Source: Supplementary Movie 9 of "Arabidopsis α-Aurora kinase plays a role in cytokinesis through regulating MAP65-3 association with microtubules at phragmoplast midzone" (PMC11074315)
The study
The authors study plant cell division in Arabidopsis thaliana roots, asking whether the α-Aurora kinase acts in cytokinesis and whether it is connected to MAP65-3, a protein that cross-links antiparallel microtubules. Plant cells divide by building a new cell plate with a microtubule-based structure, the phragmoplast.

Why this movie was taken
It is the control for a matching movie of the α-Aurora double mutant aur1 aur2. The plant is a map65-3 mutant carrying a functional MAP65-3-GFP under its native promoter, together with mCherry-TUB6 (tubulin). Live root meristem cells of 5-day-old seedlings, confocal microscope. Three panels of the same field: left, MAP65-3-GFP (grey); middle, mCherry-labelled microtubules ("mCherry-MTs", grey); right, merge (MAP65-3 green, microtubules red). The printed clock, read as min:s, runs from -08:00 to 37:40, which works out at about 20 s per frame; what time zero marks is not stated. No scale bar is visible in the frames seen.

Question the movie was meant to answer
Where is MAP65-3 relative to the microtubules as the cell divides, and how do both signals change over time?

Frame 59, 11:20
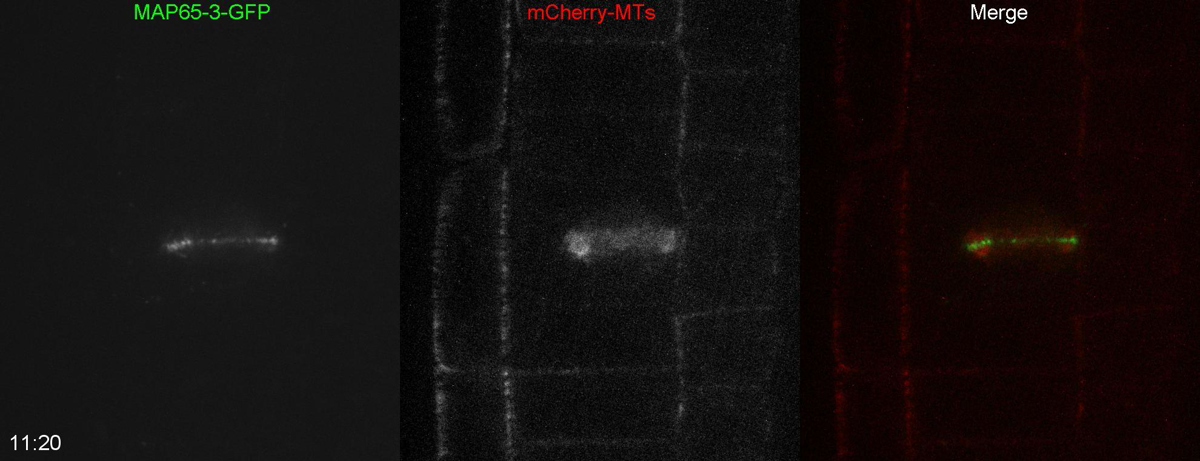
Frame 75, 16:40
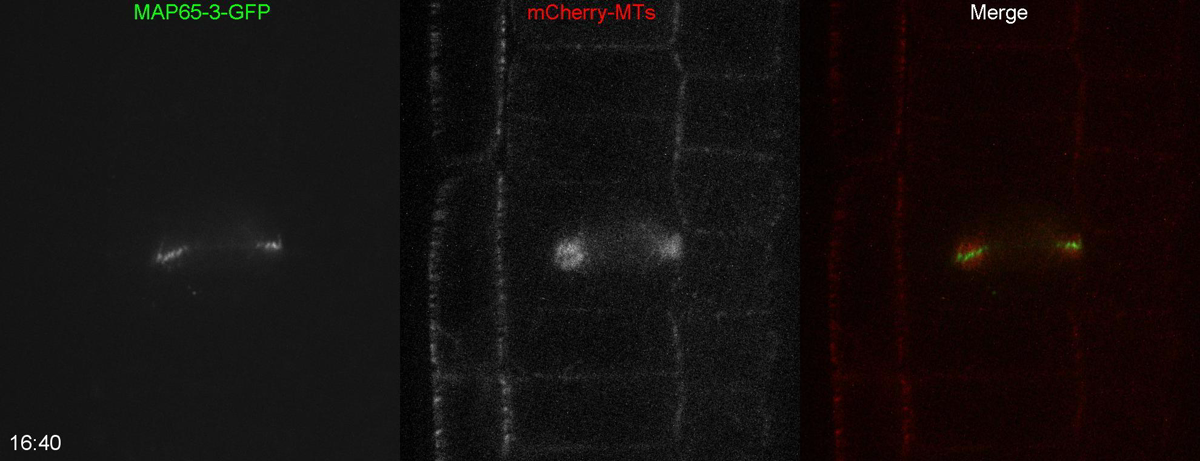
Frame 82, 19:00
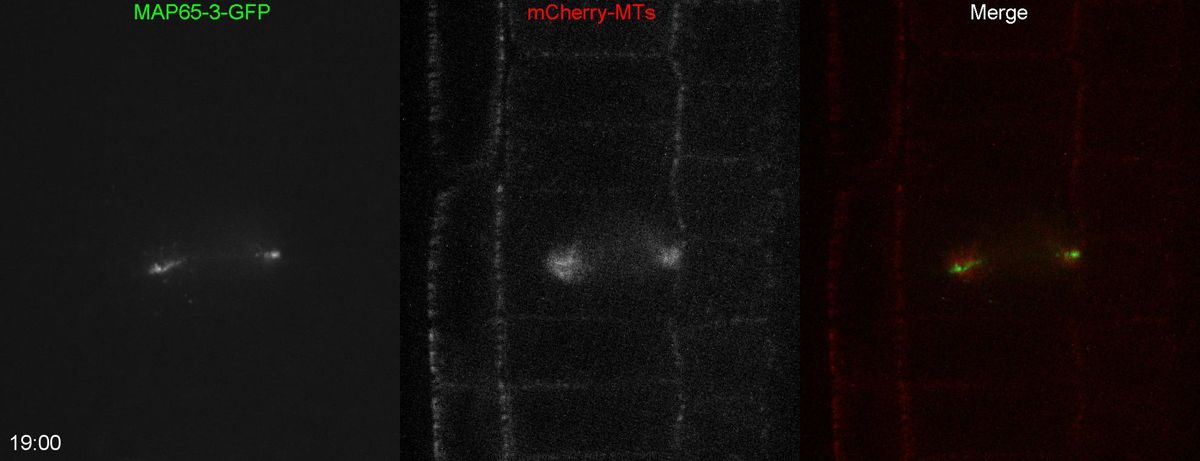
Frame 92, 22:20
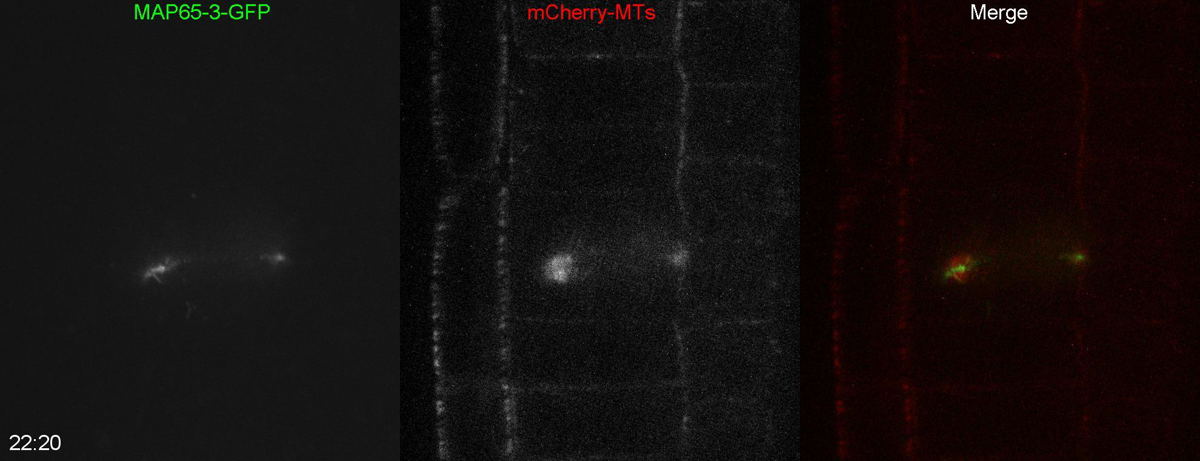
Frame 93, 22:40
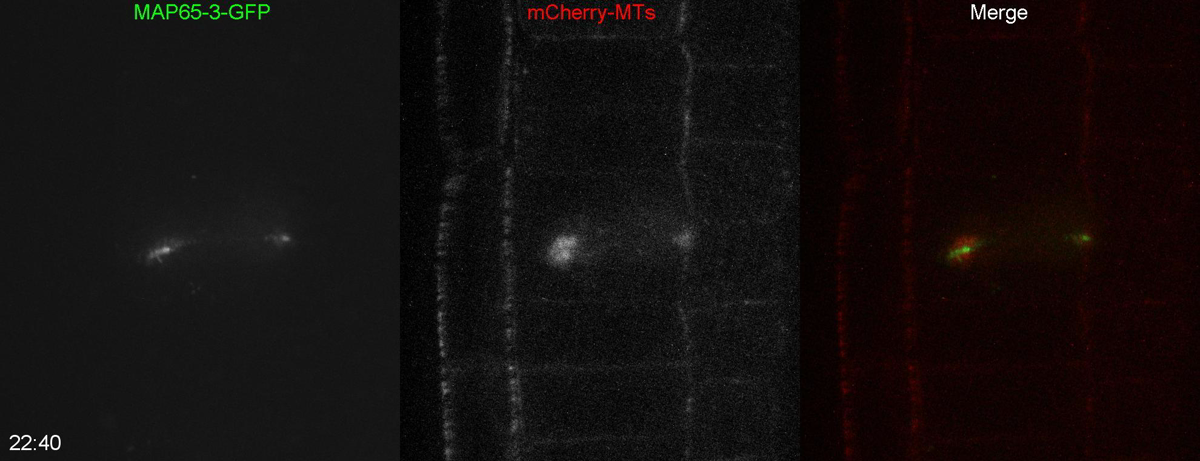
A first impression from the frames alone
MAP65-3 and microtubules seem to leave in a different order at the centre and at the contacted wall. Seen: in the centre MAP65-3 fades with tubulin, or slightly further relative to the rims, by 16:40. At the wall reached first, the tubulin patch is nearly gone by 28:40 while small MAP65-3 spots remain. Inference: central disassembly may begin by removing the cross-linker (where α-Aurora could act), whereas after wall contact microtubules may be lost first and MAP65-3 left behind. The background predicts one removal step, not two routes. Caveats: a thin MAP65-3 spot is easier to detect than diffuse tubulin, and defocus could contribute.

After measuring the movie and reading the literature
MAP65-3 specks linger where cell plate meets wall
In one dividing root cell the cross-linker MAP65-3 and the microtubules leave the centre within about a minute of each other, and weak MAP65-3 specks outlast the microtubules near the first-reached wall, but this does not establish two different removal routes.

The tests that would decide this, several control cells with z-stacks through wall attachment, cannot be run on one single-plane movie. The control result is one cell and one contacted wall.

In this cell the phragmoplast opens from disk to ring, reaches the right wall around frame 83 and fades there while the left rim keeps moving. The first reader proposed that MAP65-3 leaves before microtubules at the centre but after them at the contacted wall.

At the centre the signals fall nearly together, half-loss at frames 60 and 59. After bleaching correction MAP65-3 leads by 0.8 min in a wide strip, but 0.4 and 0.3 min in the others with intervals including zero, and the later tail changes sign. At the aur1 aur2 centre the same method finds MAP65-3 8 to 9.5 min behind, so a large difference would have been seen.

At the wall MAP65-3 lags by 1.6 min in a wide strip and 0.3 min in an equal thin strip; the lag comes from the inner trailing side, not the wall side. What is solid is a late remainder: contact-zone MAP65-3 is 17% of reference when tubulin is 3%, or 19% and 7% in the thin strip, with specks well above displaced null strips. Compared at the same stage of tubulin loss, however, a similar remainder lies behind the left rim, which had not yet reached its wall.

Other movies cut both ways. All three opened end with more MAP65-3 than tubulin at the rim, though in aur1 aur2 MAP65-3 may still be arriving there. The DD cell repeats the reader's direction, centre 0.0 to -0.6 min and contact about +1.4 min, but its contact half-loss falls in the last frames. In aur1 aur2 and AA, MAP65-3 outlasts tubulin at the centre, as the paper reports.

The best reading is one dismantling programme that leaves a small MAP65-3 remainder. That is inference; whether it sits on hidden overlaps, the plate or a cortical partner is untested, as is any role of α-Aurora.

The paper shows this movie only to 16:40. Fig. 7e shows DD spots at plate margins without tubulin, and its reviewers and authors argue over MAP65-3 outlasting microtubules in aur1 aur2. The nearest outside paper describes wild-type MAP65-3 gradually disappearing late in cytokinesis. What is left as new is small: weak specks near one contacted wall.

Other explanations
(a) Two removal routes, cross-linker first at the centre and microtubules first at the wall: about 8%. For: the sign of the wide-strip values in the control and DD cells. Against: centre lead under a minute and not kept across measures; contact lag lost in the thin strip; no test of cause. (b) A modest contact-specific hold on MAP65-3: about 20%. For: late specks above null, rim excess in 3 of 3 other cells. Against: patchy by position, comparable remainder behind the left rim at matched stage. (c) Optics and detection only (thin bright GFP line, diffuse bleaching tubulin, ring haze): about 12%. Explains much of the half-loss lag; does not explain the late remainder, which survives an equal strip and null strips.

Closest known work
PMC11074315 (source, opened): same protein, plants and movie; reports control clearing and aur1 aur2/AA persistence at the centre; differs in not reporting, in what was read, the order of loss at the contacted wall. PMC10355833 (opened, passages; nearest outside paper): after unilateral attachment the WT MAP65-3-GFP domain gradually shrinks and disappears, and persists in sac9-3; differs in that the passages read do not compare MAP65-3 with tubulin at the attached side. PMC6747500 (opened, passages): review of lagging-zone depolymerisation and phosphorylation-driven MAP65 release. PMC6421500 and PMC9643714: search openings only. Left as new: only the weak late MAP65-3 remainder near a contacted wall in one control cell.

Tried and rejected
A 4-px panel offset error made GFP look shifted toward the wall; corrected. Per-column half-loss lags were noisy and patchy. Uncorrected 2 min contact lag shrank in an equal thin strip. Other movies were re-measured with a tissue bleaching proxy and each channel's own peak: end fractions GFP/tubulin 0.55/0.46 (DD contact), 0.79-0.97/0.25-0.46 (aur1 aur2 rims), 0.53-0.64/0.29-0.39 (AA rim). These windows are coarse: DD registration jumps near frame 59 and its half-loss falls in the last frames; aur1 aur2 rim GFP peaks near the end of the movie, so it may still be arriving rather than being retained. AA centre lag is strip-dependent, 13.6 min wide and 1.9 min thin. The intervals are resampled frames of one cell, not variation between cells.

